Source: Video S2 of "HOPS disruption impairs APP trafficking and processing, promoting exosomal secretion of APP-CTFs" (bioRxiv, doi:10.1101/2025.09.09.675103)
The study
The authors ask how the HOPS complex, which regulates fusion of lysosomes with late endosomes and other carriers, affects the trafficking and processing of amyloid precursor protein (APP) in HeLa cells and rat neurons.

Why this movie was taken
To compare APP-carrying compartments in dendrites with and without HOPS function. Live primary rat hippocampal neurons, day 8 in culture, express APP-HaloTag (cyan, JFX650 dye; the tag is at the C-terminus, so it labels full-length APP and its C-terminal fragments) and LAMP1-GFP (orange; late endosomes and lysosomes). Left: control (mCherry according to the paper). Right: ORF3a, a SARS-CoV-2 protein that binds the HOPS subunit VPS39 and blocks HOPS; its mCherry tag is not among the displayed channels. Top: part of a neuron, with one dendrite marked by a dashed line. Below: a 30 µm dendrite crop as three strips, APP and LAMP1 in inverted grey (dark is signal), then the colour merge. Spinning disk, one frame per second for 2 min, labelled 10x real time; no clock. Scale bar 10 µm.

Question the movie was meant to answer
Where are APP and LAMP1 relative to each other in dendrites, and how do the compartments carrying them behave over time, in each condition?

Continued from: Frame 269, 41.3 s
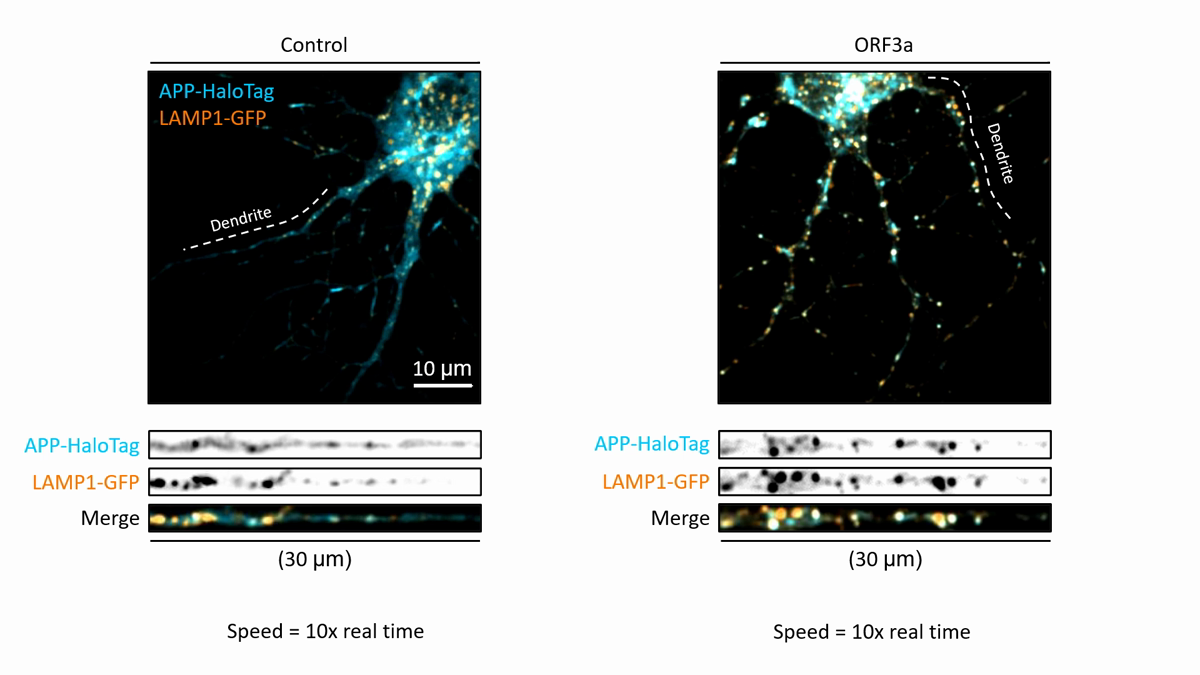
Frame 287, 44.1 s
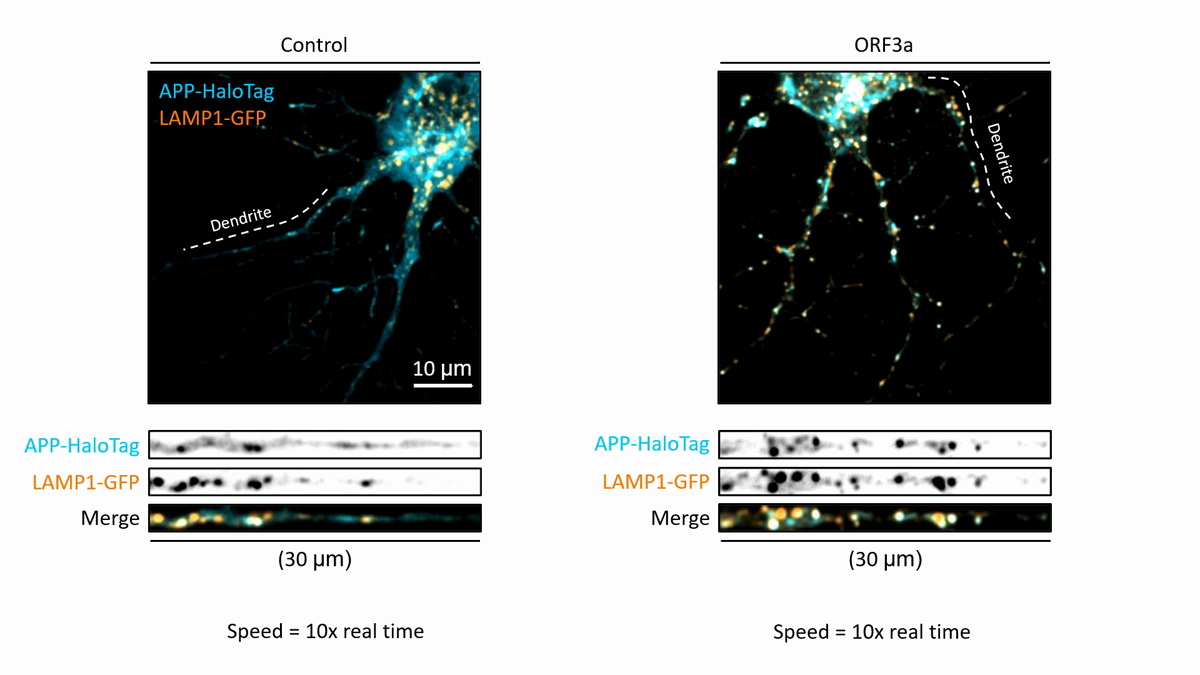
An APP-rich compartment in the control dendrite separates from the elongated LAMP1 structure and creeps another 1.3 µm or so, probably toward the soma, in uneven steps. LAMP1 goes with it, so this looks like a late endosome carrying APP rather than APP passing beneath a lysosome. The rest of the structure resolves into at least three organelles, which supports docking or crowding over completed fusion.

Farther out, the bright LAMP1 organelles regroup, and the main LAMP1 signal now overlaps the APP-dense spot. APP there becomes more compact rather than fading, so apposition is visible but degradation is not.

Still farther out, the small outward-moving LAMP1 punctum continues another 2-3 µm and meets the near-stationary APP-bearing one. Their combined LAMP1 signal is brighter, as overlap or early fusion would both produce. A diffuse APP signal follows more slowly along the same stretch, so APP and LAMP1 carriers part company here.

The ORF3a dendrite is still a held image.

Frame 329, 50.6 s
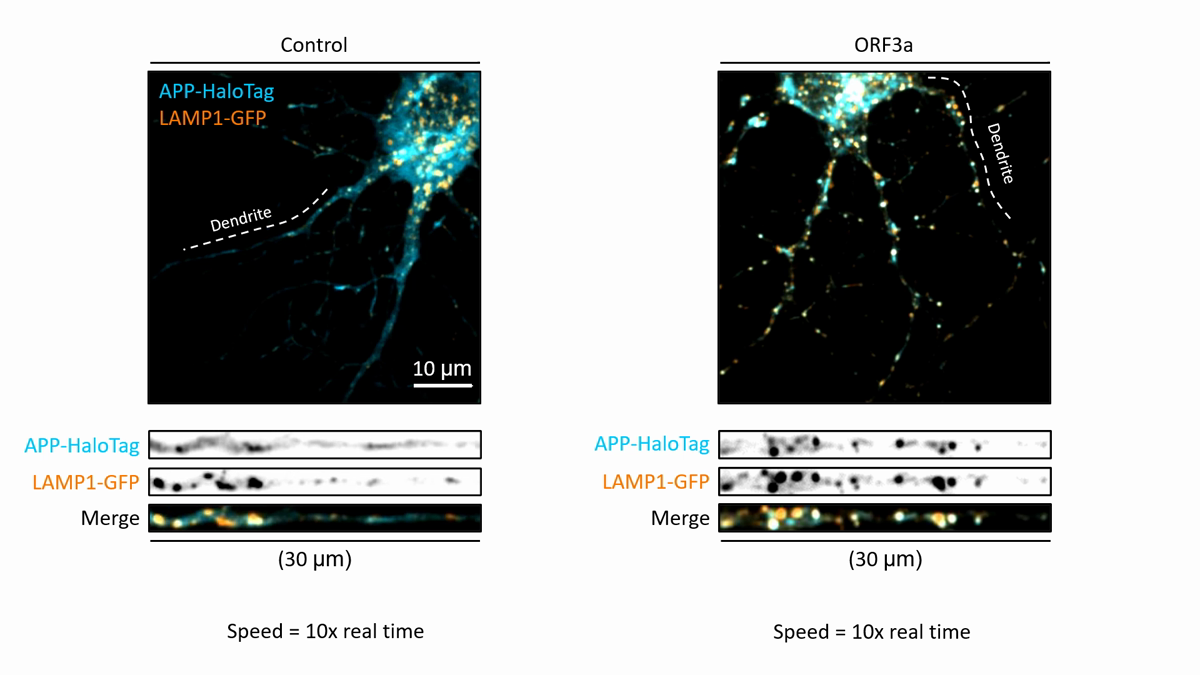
The control dendrite's LAMP1 organelles keep meeting and parting while the APP-bearing ones stay behind. Several proximal organelles gather into one large LAMP1 body a couple of microns distal to the APP-rich late endosome, then resolve into a smaller organelle and a larger one that moves about 2 µm farther out. The larger one carries little APP, so this looks like transient clustering or docking, though fusion followed by fission is possible. The late endosome keeps its APP and LAMP1 together.

At the APP-dense spot farther out, a strongly LAMP1-positive, APP-poor organelle moves about 1.5 µm away and then probably returns. APP stays with the LAMP1 left behind. The spot's intensity fluctuates, so its paler look now is weak evidence for degradation.

The brighter distal LAMP1 signal from my last note splits into fainter puncta, favouring overlap over lasting fusion. A small punctum then appears about 6 µm beyond and edges outward, probably a departing member, though its path is not continuous.

The ORF3a dendrite is still a held image.

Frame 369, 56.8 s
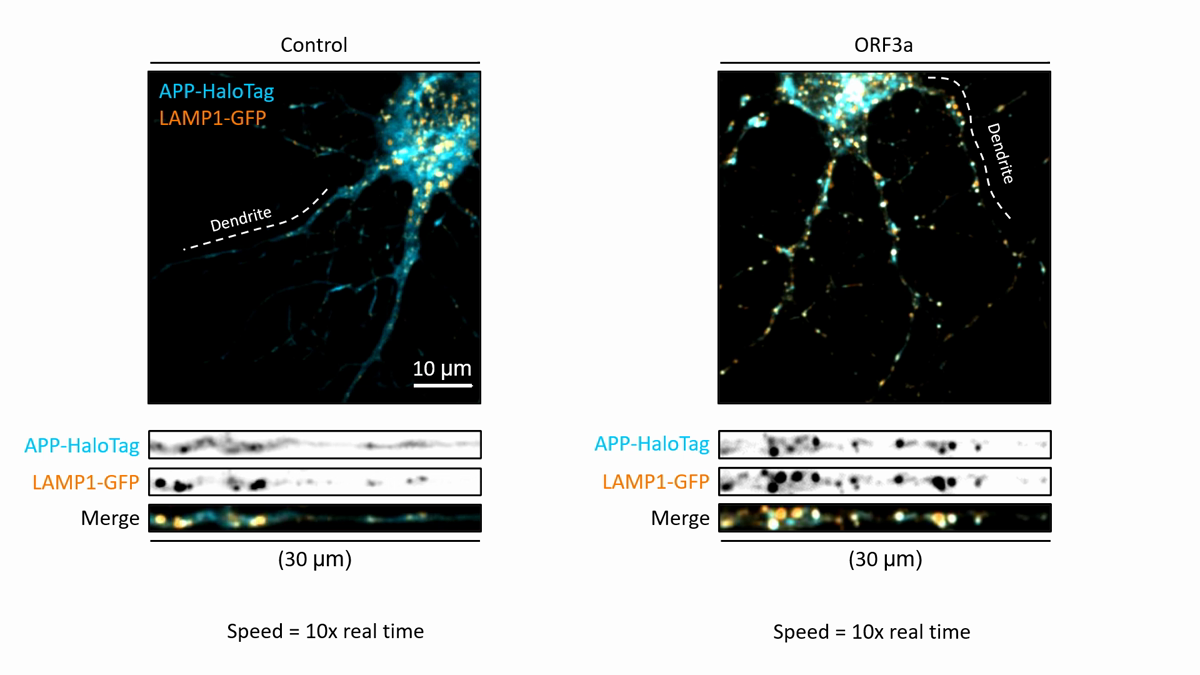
The control dendrite's LAMP1 organelles swap neighbours again, and one runs to the APP-bearing late endosome. This APP-poor organelle sits about 2-3 µm distal to the endosome for most of the interval, then moves inward in about 2 s and ends as a lobe on the endosome's outer side. APP stays compact there, so contact has not visibly become clearance.

The larger LAMP1 body farther out moves distally into the next cluster, forming a chain that separates and regroups into a two-lobed bright structure with fainter organelles beside it. Lobes that stay resolvable favour docking or crowding over completed fusion.

In the thin shaft, traffic runs both ways. The small outward traveller leaves the imaged stretch, and late in the interval another LAMP1 punctum enters there and moves about 3-4 µm inward. At the near-stationary APP spot, APP stretches about 2 µm outward without matching LAMP1, and an APP patch then appears farther out, probably a LAMP1-poor carrier departing.

The ORF3a dendrite is still a held image.

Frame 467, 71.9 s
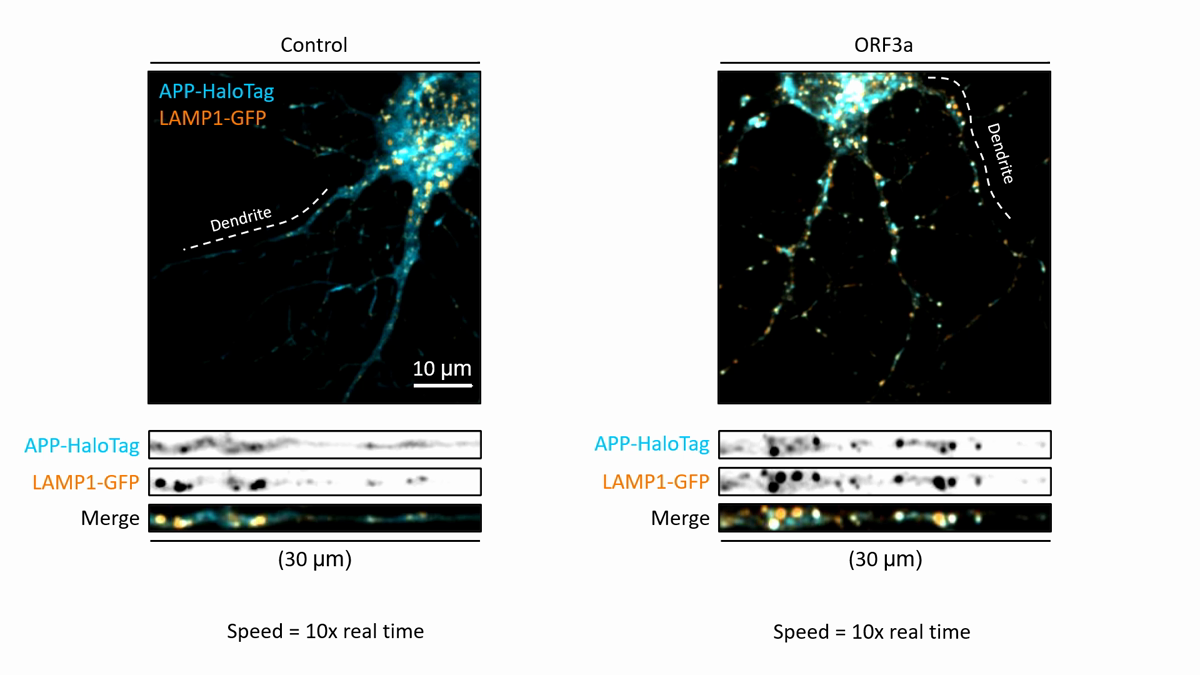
The ORF3a dendrite now shows how its APP-holding compartments behave, because its recording starts partway through this interval, after the control's 2 min clip has ended and frozen. Over about 16 s of recording the large APP/LAMP1 compartments stay within a fraction of a micron of their places and keep their APP, whereas control organelles ran 12 µm in 10 s. This is the first motility evidence for ORF3a, and it supports APP being retained in parked late endosomes, although one short interval could still be a pause.

Transport has not stopped altogether. In the neurite beyond the labelled dendrite, a stretched, APP-rich carrier with little LAMP1 travels about 8 µm, probably away from the soma, at about 0.6 µm/s, past LAMP1 puncta that stay put. In the labelled dendrite, a faint APP spot also leaves the proximal group toward the soma-facing end. These may be secretory, recycling or early endosomal carriers, which HOPS block need not immobilise.

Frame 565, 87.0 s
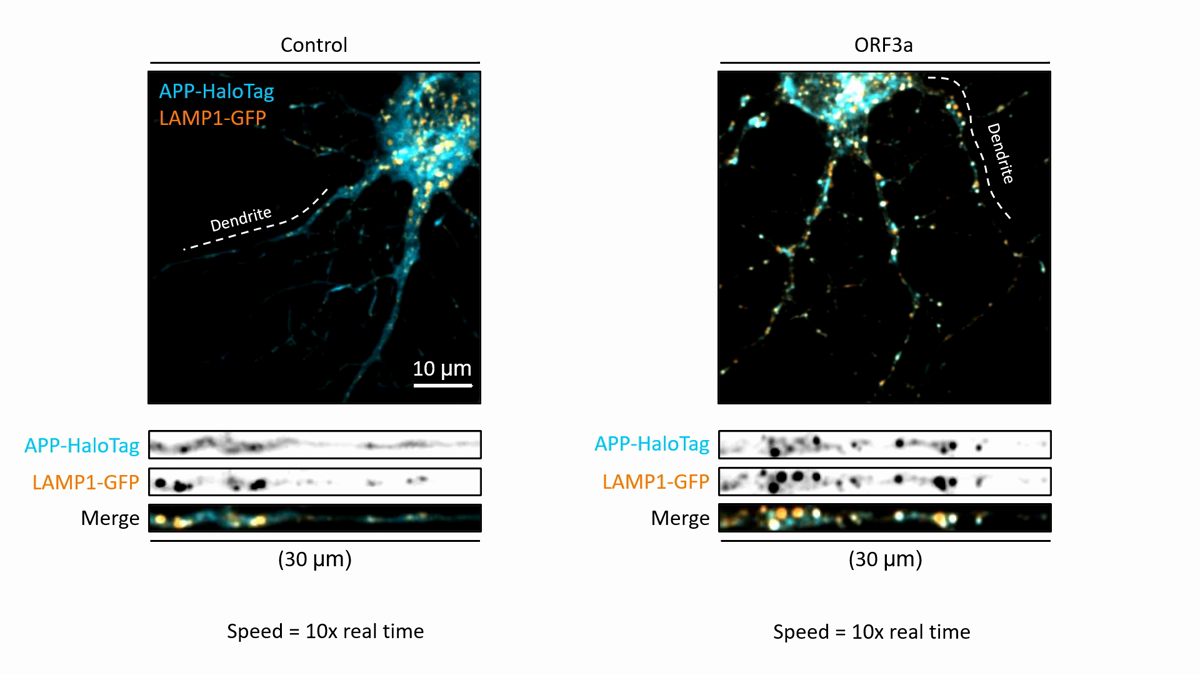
The ORF3a neuron keeps its large APP/LAMP1 compartments parked while small carriers move past them. In the labelled dendrite, the proximal group and the outer APP-rich puncta hold their positions over some 33 s of recording, while a faint APP streak leaves the proximal group and moves a few microns outward. In the neurite beyond it, the stretched APP-rich, LAMP1-poor carrier continues another 11 µm or so at about 0.4 µm/s, passing stationary LAMP1 puncta. In a neighbouring dendrite a small, APP-poor LAMP1 organelle probably passes a large APP-filled compartment and goes on about 6 µm in all, though it is hidden partway. The slender LAMP1-rich structure in a thin process below the soma changes length but does not travel.

ORF3a has therefore not shut down transport everywhere. The arrest is specific to the large APP-holding compartments, perhaps because they are swollen, tethered or poorly coupled to motors. ORF3a is reported to slow Rab7 compartments while Arl8b compartments move more (PMC10918171), which would fit, but neither is labelled here.

The control stays frozen.

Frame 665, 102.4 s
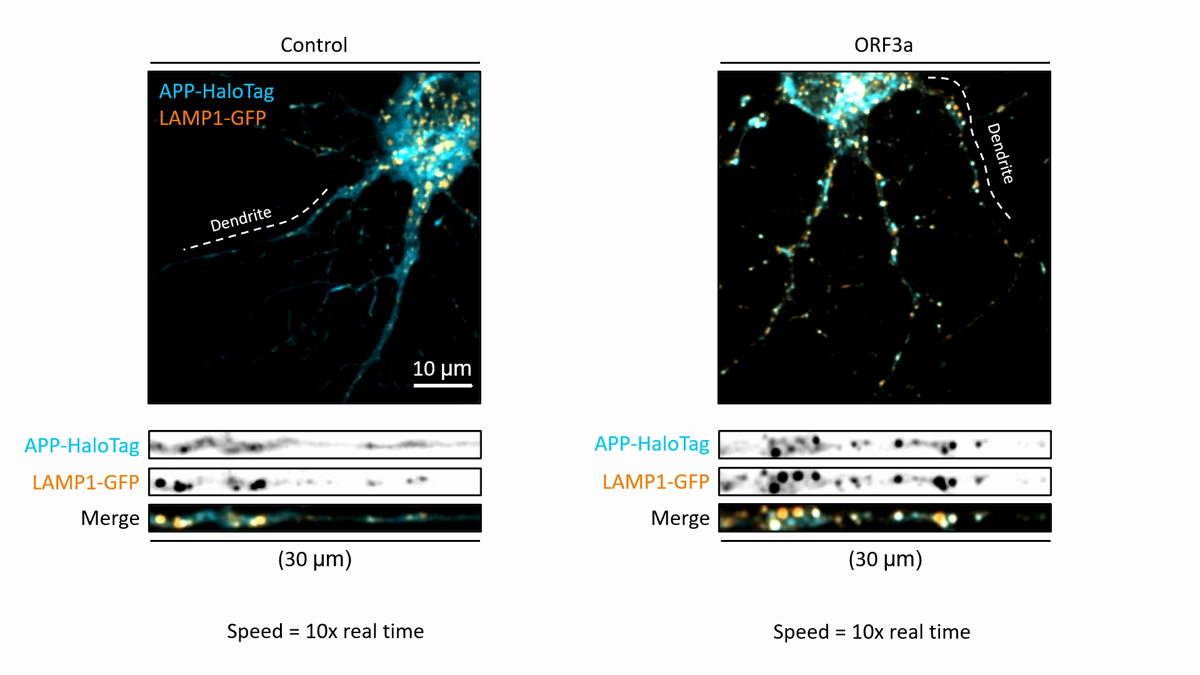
The ORF3a dendrite still holds its APP in the same LAMP1 compartments. The proximal group and the outer APP-rich puncta keep their positions and partners through another 33 s of recording, with no visible loss of APP, merging or long run. That fits late endosomes that keep their cargo because they cannot fuse with lysosomes, though the tag cannot show whether the APP is intact or already cut to C-terminal fragments.

Small organelles remain more mobile. In a neighbouring dendrite, a small APP-poor LAMP1 punctum pauses beside another one, separates, and moves about 2 µm back to a large APP-filled compartment, which stays put. The slender LAMP1 structure below the soma changes slightly in length but does not travel, so it is not evidence for a moving carrier.

The control remains frozen. Both clips show about 2.2 recorded seconds per labelled second, so slower playback cannot explain the immobility of the large ORF3a compartments. The contrast is real for these two dendrites, but each is only one.

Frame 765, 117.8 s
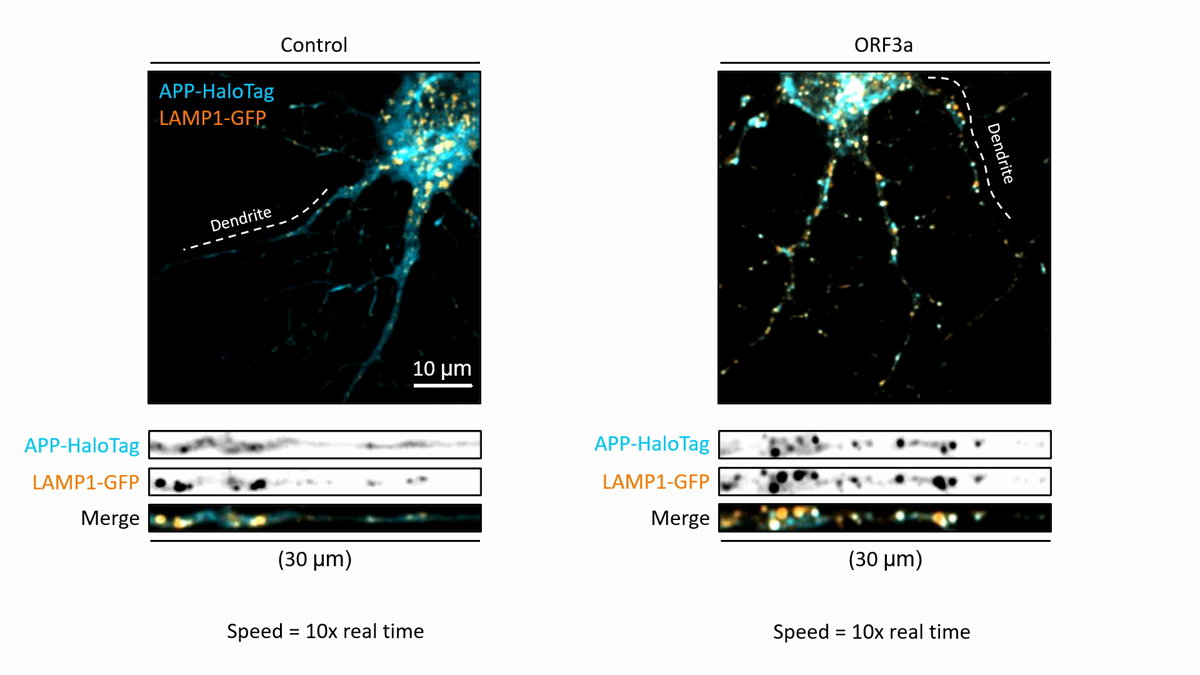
The ORF3a dendrite keeps its APP-holding compartments parked while a small LAMP1 organelle runs through a neighbouring dendrite. The proximal group and the outer puncta stay within a fraction of a micron of their places, and APP neither fades visibly nor leaves them; one APP-rich compartment makes a brief shift of about 0.3 µm and returns. Nearby, the small APP-poor LAMP1 organelle leaves a large APP-filled compartment, travels about 9 µm outward in about 9 s, past several stationary puncta, and stops beside another one. Microtubule tracks and motors therefore still work there, which favours a defect of the large compartments themselves.

Inside the proximal group, one large LAMP1 organelle extends a lobe toward its neighbour, but the two stay resolvable. That fits late endosomes that meet without completing fusion, though crowding would look the same.

"Paired" was too uniform a word: two of the large proximal LAMP1 organelles and the big outer one hold less APP than their neighbours. APP is probably retained unequally, perhaps because the organelles differ in maturity or in what they received.

The control is still frozen.

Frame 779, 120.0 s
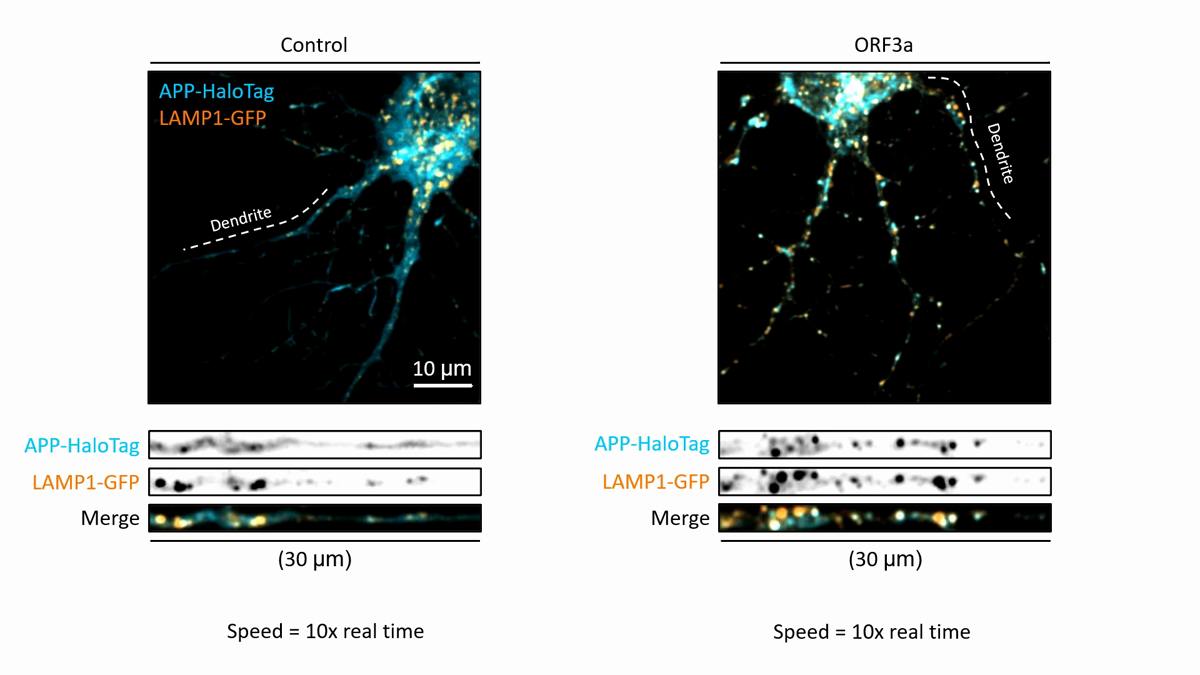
The ORF3a dendrite ends with its APP still held in the same LAMP1 compartments. In these last few recorded seconds nothing large moves, merges or loses APP beyond flicker, and the control remains frozen, so the interval adds little.

Across its own 2 min recording, the ORF3a dendrite's large APP/LAMP1 compartments stay within about 0.3 µm of their places, while LAMP1-poor APP carriers and small LAMP1 organelles travel many microns in the same neuron. In the control's 2 min, LAMP1 organelles, mostly poor in APP, run both ways at about 1.2-1.6 µm/s on the longest runs and repeatedly meet and part, while APP fills the shaft. That fits blocked HOPS leaving late endosomes unable to pass APP on for degradation, though neither fusion nor degradation was resolved. The arrest could be secondary to cargo build-up or follow another ORF3a action, such as the Rab7 hyperactivation reported in other cells (PMC10918171). Each condition is one dendrite.

Both clips play at the same rate, one after the other, so their motility can be compared directly.

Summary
Neurons deliver APP to endosomes, and HOPS normally tethers late endosomes to lysosomes so that cargo can be degraded. The two clips play one after the other at the same rate, about 2.2 recorded seconds per labelled second: control to about 57 s, then frozen; ORF3a a held image until about 64 s, then playing to 120 s. In the control dendrite, APP fills the shaft with a few denser patches, while most LAMP1 organelles hold little APP. One LAMP1 organelle runs about 20 µm outward (5-12 s), stalls and backs up (by 16 s), then runs back toward the probable soma side (18-24 s), at 1.2-1.6 µm/s while running. Others gather and separate beside APP-bearing compartments (28-57 s), without resolved fusion or APP loss. Some APP moves in LAMP1-poor carriers (about 20-22 s).

In the ORF3a dendrite, APP sits in large LAMP1 compartments from the first frame, and these stay within about 0.3 µm of their places once the clip plays (64-120 s, 2 min of recording). This fits late endosomes retaining cargo when fusion is blocked, but neither failed fusion nor failed degradation was seen directly. Small carriers still travel in the same neuron.

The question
The movie answers it for these two dendrites. In the control, APP is mostly spread along the shaft and only some of its denser spots coincide with LAMP1 (0 s). LAMP1 organelles move both ways and change neighbours (rearranged between 0, 16 and 41.3 s). APP-dense spots move more slowly: one creeps about 3 µm toward the soma (0-12 s) and another reverses and moves over 4 µm that way (38-45 s). In the ORF3a dendrite, APP and LAMP1 largely share large compartments, though with unequal APP content, and these barely move (same layout at 71.9, 87, 102.4 and 120 s). Another movie of the study, with the tag at the N-terminus, shows similarly parked ORF3a compartments. How general this is needs more cells, and the cause of the arrest, APP cleavage and degradation remain unresolved.

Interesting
1. Arrest is selective. In the ORF3a neuron an APP-rich, LAMP1-poor carrier travels nearly 20 µm (66-85 s) and a small LAMP1 organelle about 9 µm (106-111 s), past large compartments that stay parked. Confidence is high for the movement and low for its cause: size, tethering, motor loss, or altered Rab7 and Arl8b balance, since ORF3a is reported to slow Rab7 compartments and speed Arl8b ones (PMC10918171). Track carriers by size, image Rab7, Arl8b and motors, and compare VPS39 or VPS41 knockdown with ORF3a that cannot bind VPS39.

2. Control lysosomes meet APP-bearing compartments without visible transfer (20-24 and 41-57 s). Contacts may be passing, docking or kiss-and-run. I am confident that organelles overlap and part, but not that membranes touch. Add a fluid-phase content-mixing assay and super-resolution imaging, with and without HOPS.

3. ORF3a shaft APP looks depleted, so trapping may reduce surface or recycling APP. Confidence is moderate for the pattern and low for the cause, since bright puncta may set the display contrast. Quantify raw intensities, label surface APP with an extracellular antibody, and chase it, alongside N- and C-terminal tags.

